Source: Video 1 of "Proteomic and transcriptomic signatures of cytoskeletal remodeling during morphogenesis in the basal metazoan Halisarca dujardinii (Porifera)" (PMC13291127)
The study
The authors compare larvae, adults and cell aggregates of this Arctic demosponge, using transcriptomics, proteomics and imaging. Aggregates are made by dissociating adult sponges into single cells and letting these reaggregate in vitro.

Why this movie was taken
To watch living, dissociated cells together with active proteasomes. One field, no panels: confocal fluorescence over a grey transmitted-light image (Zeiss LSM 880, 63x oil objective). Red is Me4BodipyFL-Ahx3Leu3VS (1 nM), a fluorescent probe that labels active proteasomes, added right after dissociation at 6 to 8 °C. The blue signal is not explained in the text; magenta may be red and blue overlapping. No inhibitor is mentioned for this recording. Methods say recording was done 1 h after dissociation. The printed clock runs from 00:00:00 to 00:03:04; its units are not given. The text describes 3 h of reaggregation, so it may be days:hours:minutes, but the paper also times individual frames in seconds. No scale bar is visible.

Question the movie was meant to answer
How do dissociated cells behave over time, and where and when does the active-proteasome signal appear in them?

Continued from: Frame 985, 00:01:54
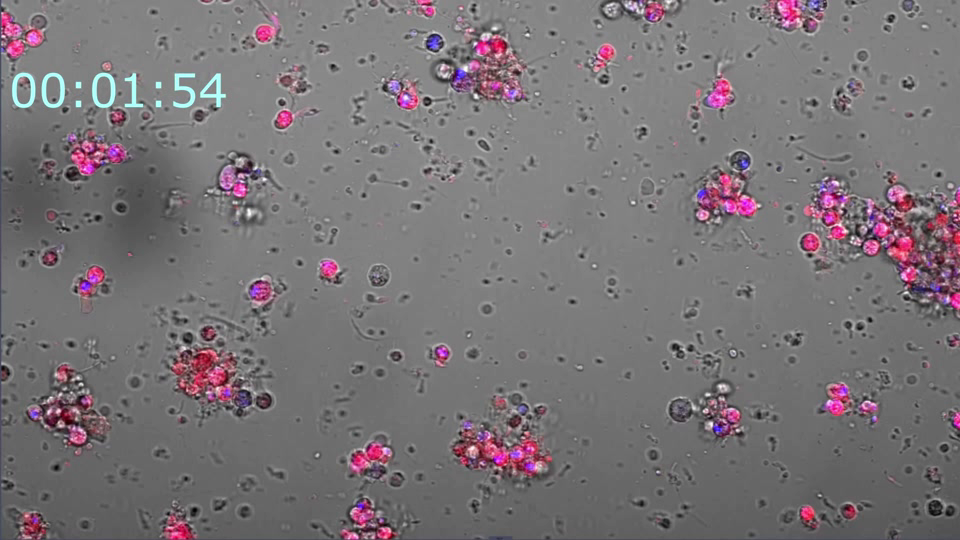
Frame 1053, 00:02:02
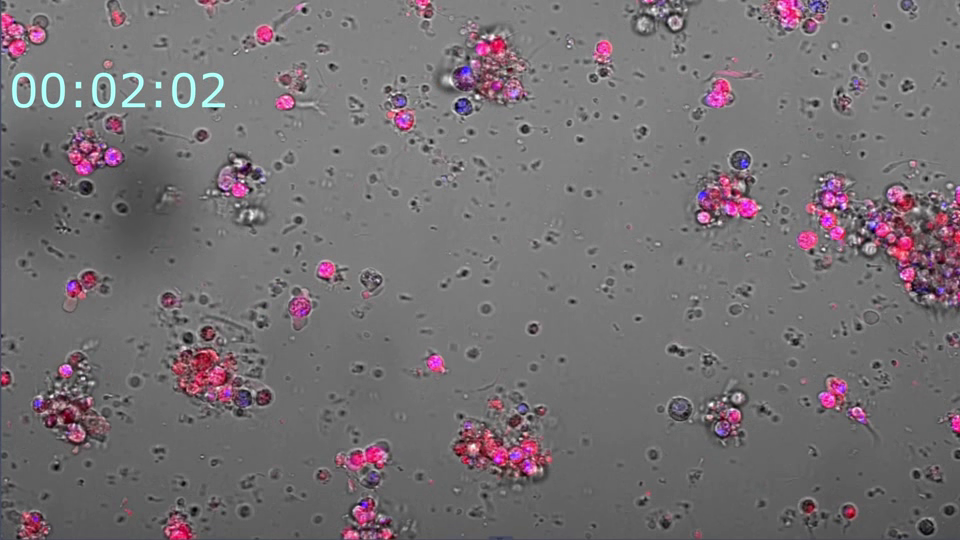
The aggregates mostly hold, while single cells probe, pause and move in bursts. The cell with several paddles stays nearly still, then travels about two cell diameters late in the interval. Its projections regroup on opposite sides, ending with one broad, smooth-edged lobe. That outline favours a lobopodium or bleb here, though blurred flagella are not excluded. The pale granular cell, until now almost inert, extends a process on one side, rounds up, then shows another on the opposite side, so it too can change its surface quickly.

The upper-right group trails one long, probe-bearing filament that lengthens, then appears as a fan. Because it stays attached to the group, it restores some support for flagella there.

The labelled cell that left the pale group near the top left hovers beside it, nearly touching once, without clear attachment. The round cell detached from the upper central cluster is gone from that spot; a similar one now sits at the lower margin, possibly the same cell returning.

The large mass still has not fused with its neighbour, and proteasome labelling shows no general rise.

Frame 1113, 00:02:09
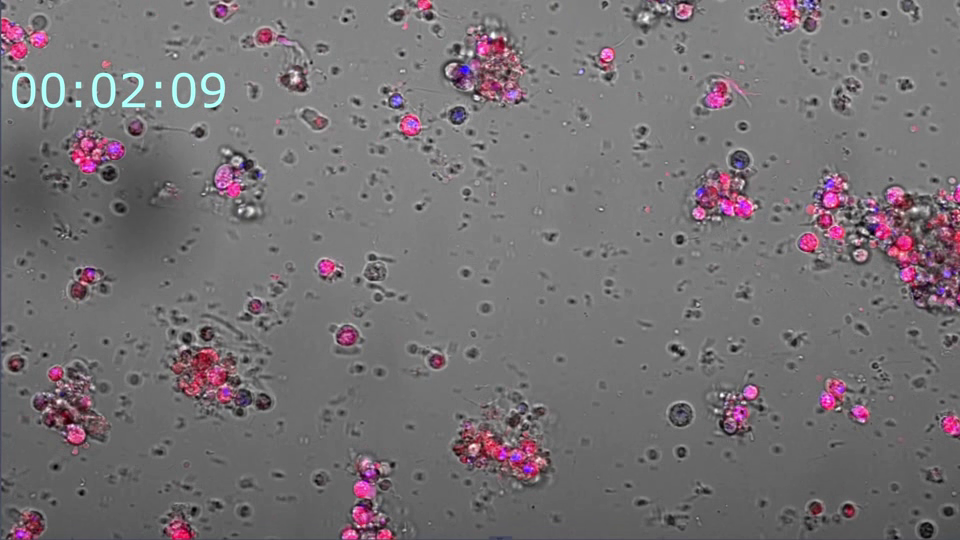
Aggregation resumes by group capture: the small labelled group near the bottom rejoins the cluster it had earlier drawn away from. Its cells first pull into a tight rosette, which then turns; only in the last step does it swing down and form a short chain with the cluster's upper cells. Separation was therefore not final, though this new contact has yet to prove firm.

The cell with several paddles travels about two cell diameters away from its labelled neighbour while losing most of its projections, ending nearly round with one low, clear lobe. Because its smooth lobes kept their shape and place for part of this time, retracting lobopodia or blebs now fit better than the blurred flagella I favoured earlier.

A labelled cell near the large left cluster also crosses several cell diameters into open ground. Near the top left, another arches a probe-bearing process toward a pale group, perhaps touching it.

The flagellated cell dims abruptly, then partly recovers, consistent with turning or focus. The large mass remains unfused with its neighbour, and proteasome labelling shows no general rise.

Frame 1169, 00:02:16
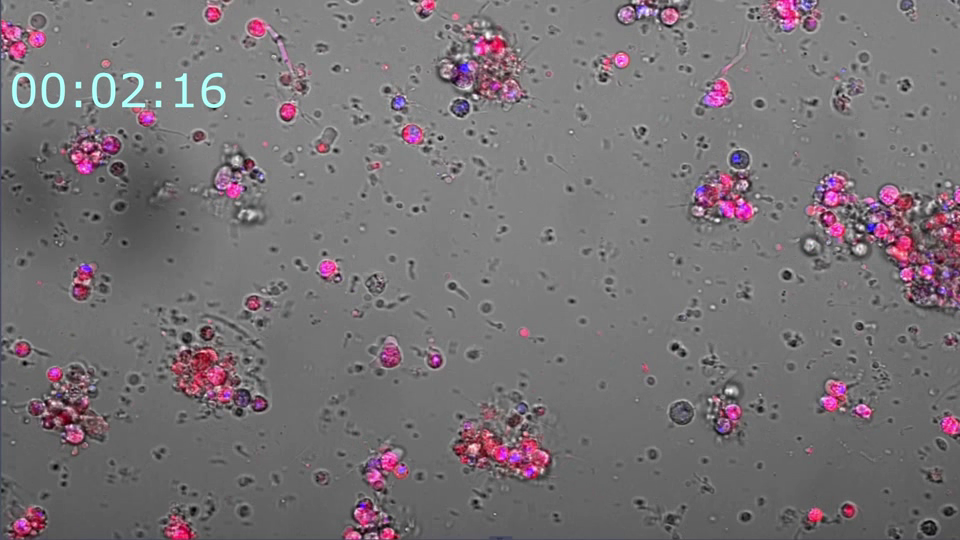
The cells keep making contacts that prove weak. Near the bottom, the small labelled group loses touch with the cluster below almost at once: its cells turn, a narrow gap opens, and it hovers within about half a cell of the cluster for the rest of the interval. That rejoining was only a brief touch, and the group's own rotation probably broke it, although its members stay together.

Near the top left, the labelled cell's probe-bearing process straightens until it seems to bridge to the pale group. Its persistence suggests an adhesive extension under tension, although a flagellum lying alongside is possible. The cell that had gone round travels about two cell diameters toward the flagellated cell, mostly late, carrying one broad lobe that further favours a lobopodium or bleb.

At the large mass's lobe, a strongly labelled cell turns pale almost in place. Because the probe is bound covalently, tilting out of the focal plane is likelier than lost proteasome activity, though replacement by another cell remains possible. The mass stays unfused with its neighbour, and proteasome labelling shows no general rise.

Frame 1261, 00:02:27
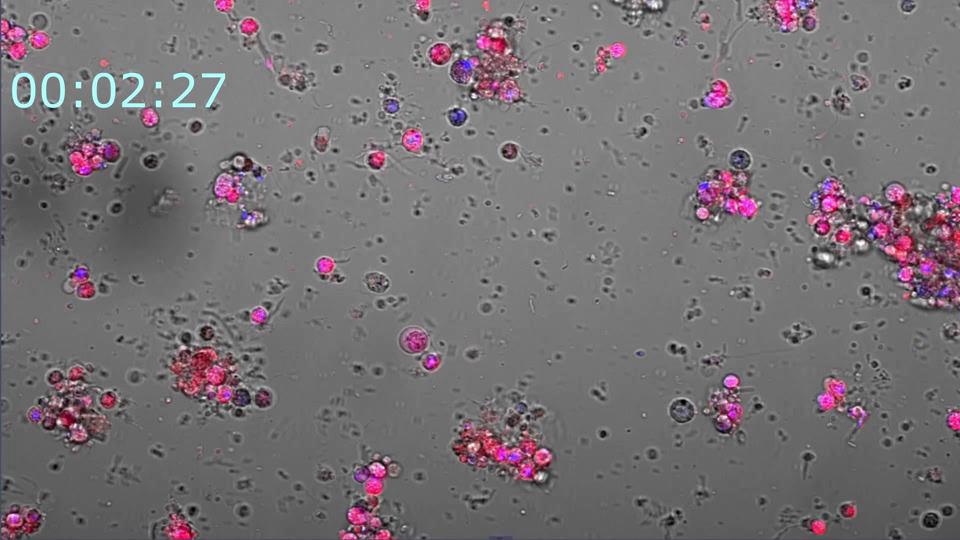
Contact between two single cells now lasts longer than the earlier brief meetings. The cell with the broad lobe moves about one cell diameter to the flagellated cell, touching it early in the interval, and the two stay side by side to the end. Soon after contact its separate lobes give way to one even, clear rim around the strongly labelled core, making the whole cell about a quarter wider than the core. The lobes were therefore probably blebs or lobopodia that spread into an encircling bleb or lamella, though swelling from damage would look similar.

Near the top left, the process bridging to the pale group swings aside, ends free in the medium, then touches the group again. Its contact is therefore intermittent, and it behaves as a flexible extension more than a fixed tether; the probe along part of its length suggests cytoplasm rather than a bare flagellum. The labelled cell below that group leaves early. At right, a cell beside a labelled pair puts out a long, curved, probe-bearing process that changes shape in the same way.

Proteasome label appears at the small group beside the large granular cell, where a refractile, out-of-focus body had been, so refocusing or replacement is likelier than new activity. The large mass remains unfused with its neighbour, and labelling shows no general rise.

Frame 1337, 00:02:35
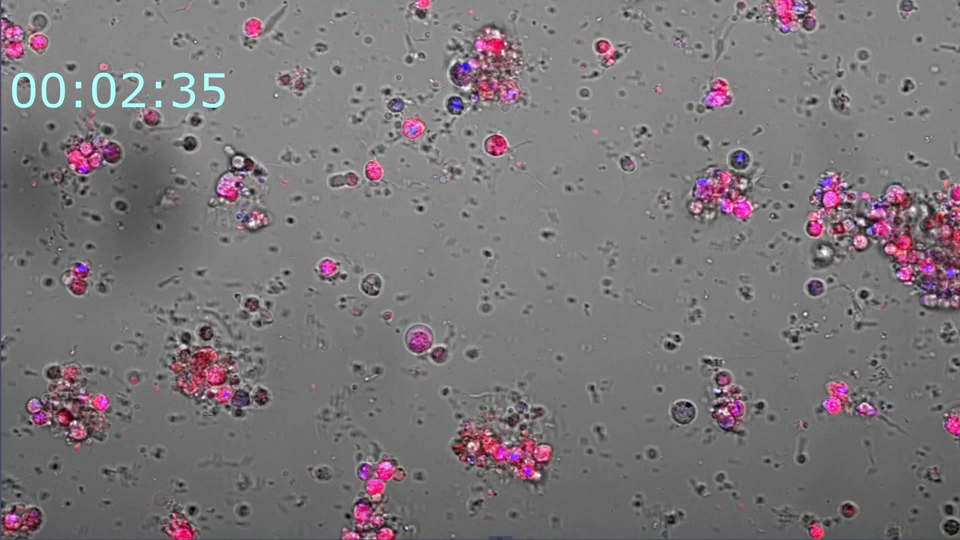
Dissociated cells keep testing and dropping contacts, and one leaves an established cluster. A strongly proteasome-labelled round cell slips along the edge of the upper central cluster, jumps off by about three cell diameters in one step, and moves about two more. Long thin filaments beside it at the end could be its flagellum and a shed one.

Below, another labelled cell draws in its projections, moves almost against a labelled neighbour, then turns back beside a two-lobed body. That body swings its labelled end toward the cell, touching or nearly touching it, but no firm bond follows. It could be two cells or one with a stable lobe.

Near the top left, the extension reaching to the pale group is withdrawn from it, and the labelled cell's process swings the opposite way; a flagellum or weakly attached extension fits.

The flagellated cell beside the clear-rimmed one dims, brightens and dims again, while the rimmed cell next to it keeps its label. Illumination is therefore not the cause, and turning or focus explains the flicker better than changing proteasome activity. The large mass remains unfused with its neighbour, without a general labelling rise.

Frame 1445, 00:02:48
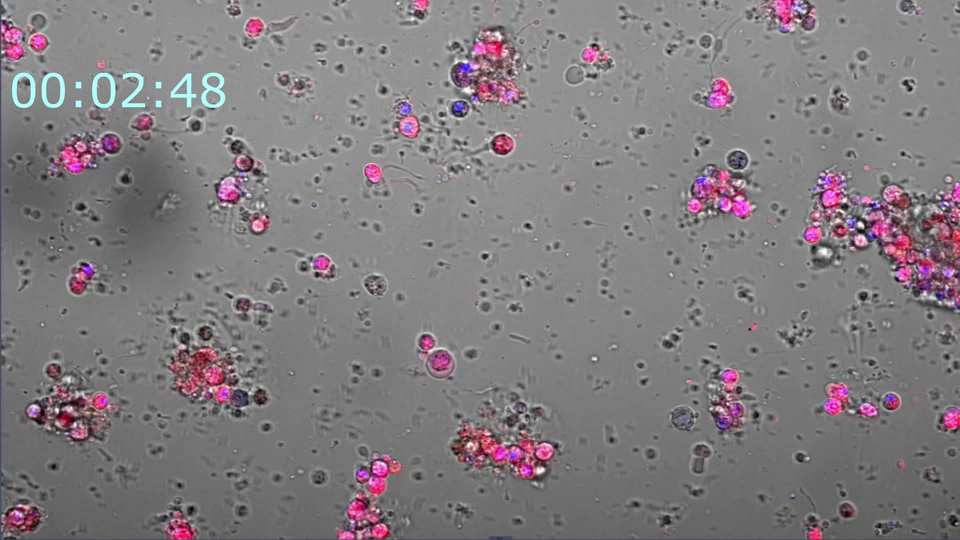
Single cells and one small unit are crossing open ground, while a recent contact lasts longer than most. The two-lobed body leaves its labelled neighbour and crosses more than twenty cell diameters, pausing midway, to reach the large granular cell's vicinity; the quiet bodies around it argue against flow. As it turns it keeps one labelled end and one clear, featureless, straight-sided end. A choanocyte with its collar would look like this and carry the flagellum such travel needs, whereas a second cell would be expected to show some signal; a stable bleb remains possible.

A round cell below the large mass travels irregularly, trailing a long filament, to the labelled pair and its companion, whose own process has disappeared. It is probably one flagellated cell: it turns pale and refractile on the way, then regains label, supporting focus rather than proteasome activity as the cause.

The clear-rimmed cell and its flagellated partner exchange sides yet stay within reach of each other, although a narrow gap shows between them at times, so they may be loosely held. The cell that left the upper central cluster again shows a long filament, supporting a flagellum. The large mass remains unfused with its neighbour, without a general labelling rise.

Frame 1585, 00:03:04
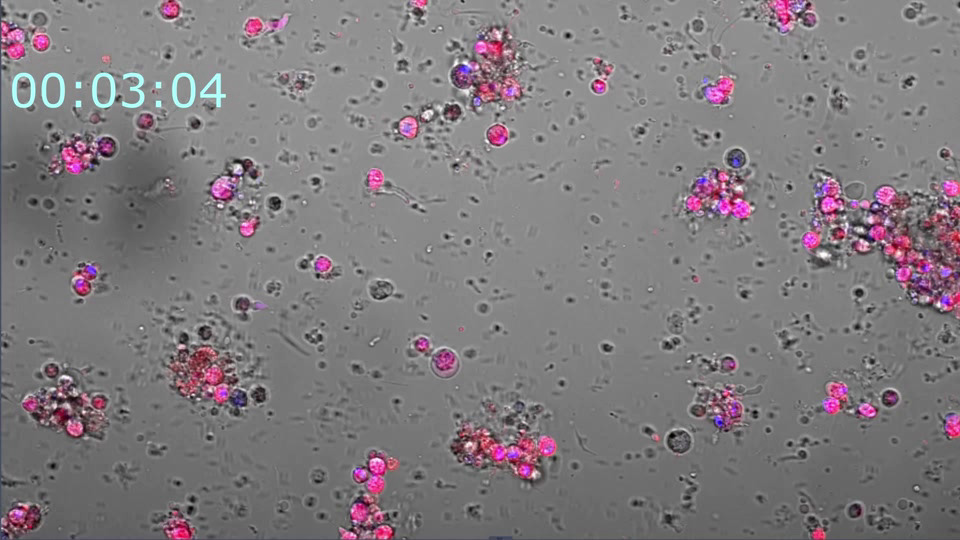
The cells still exchange partners at the end, so reaggregation is incomplete. At the small group beside the large granular cell, a strongly labelled cell lifts off gradually, ending about a cell diameter away, while the group rounds up. The two-lobed body quickly circles to this group and hovers; finally only one round, faintly labelled cell is clear at its margin, so it may have attached, turned end-on or split. The granular cell then shifts about a diameter away.

The round cell near the labelled pair swims out about two diameters, apparently returns to touch its neighbour, and moves off again, fitting flagellar motility with weak adhesion. After a long spell side by side, a narrow gap also opens between the clear-rimmed cell and its flagellated partner. The large mass remains unfused with its neighbour.

Across the recording, proteasome label was present from the start, spread through cells in groups and alone over roughly the first eighty clock units, then stayed level to the end. That course did not follow individual contacts. Selective, reversible adhesion therefore appears to limit assembly; this movie cannot show whether proteasome activity is required.

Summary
Dissociated *Halisarca* cells rebuild multicellular groups by moving, touching and selectively adhering, but most contacts are reversible. Groups already existed at 00:00:00. By 00:00:05 two groups low in the field had joined, apparently after a process bridged them, and they still formed one mass at 00:03:04. Single cells crossed open ground while nearby bodies stayed put, so they propelled themselves. Freed choanocytes of this sponge swim by flagellum and its amoeboid cells crawl (PMC11082956); both probably occur here. Groups lost cells as well as gaining them: one loosened by 00:00:28, another travelled about ten cell diameters by 00:00:44 while shedding a member, and a granular cell attached to the central group from the first moments was let go before 00:00:50. A group that touched the cluster below at 00:02:09 parted again almost at once. The satellite cluster captured by the large mass swung toward its neighbour around 00:00:44, but I saw no clear fusion.

Proteasome label spread and then levelled off: the labelled area roughly doubled by about 00:01:23 and stayed nearly constant to 00:03:04. Assembly remained incomplete.

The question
Partly answered. Behaviour is clear: cells repeatedly travel, contact, join and leave, while some larger clusters persist (00:00:00, 00:00:44, 00:03:04). Probe signal is present from the start in scattered cells, cluster patches and tiny free bodies. It covered about half of the area carrying the second signal at first, about 90% by 00:01:23 and little more at the end. The second signal kept a nearly steady area, so settling into focus cannot be the main cause, and the plateau is not display saturation. Label lies mainly in cell bodies, occasionally in processes. It rose in groups and lone cells alike, and individual contacts did not visibly trigger it. Because the probe binds covalently, the rise and plateau may reflect uptake, then exhausted probe or occupied active sites, rather than changing activity. Without an inhibitor, requirement is untested, and the clock's units remain uncertain, though hours and minutes fit best.

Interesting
1. Some round cells stay weakly labelled beside strongly labelled ones, notably at the large left cluster's margin (00:00:44 to 00:03:04), even after the general plateau. Cell types may differ in proteasome activity or probe uptake. The contrast is fairly certain, the cause is not. Adding fresh probe after the plateau, sorting cells by label and measuring proteasome activity in lysates, with an inhibitor-pretreated control, would separate these.

2. Clusters that hold together still fail to keep new arrivals, and even a contact held for over forty clock units was lost (before 00:00:50). Cells may need a matching partner or enough aggregation factor to bond firmly; time alone was not enough in that case. Reversibility is well supported, its cause is a guess. Tracking marked cell types while varying calcium or aggregation factor would test it.

3. A lobed cell replaced its lobes with an even, clear rim around its labelled core soon after touching the flagellated cell (about 00:02:23) and kept it to 00:03:04. This could be a spread lamella, an encircling bleb or swelling from damage. The change is clear, its nature is uncertain. Live actin and membrane labelling, z-stacks and a viability dye would distinguish these.

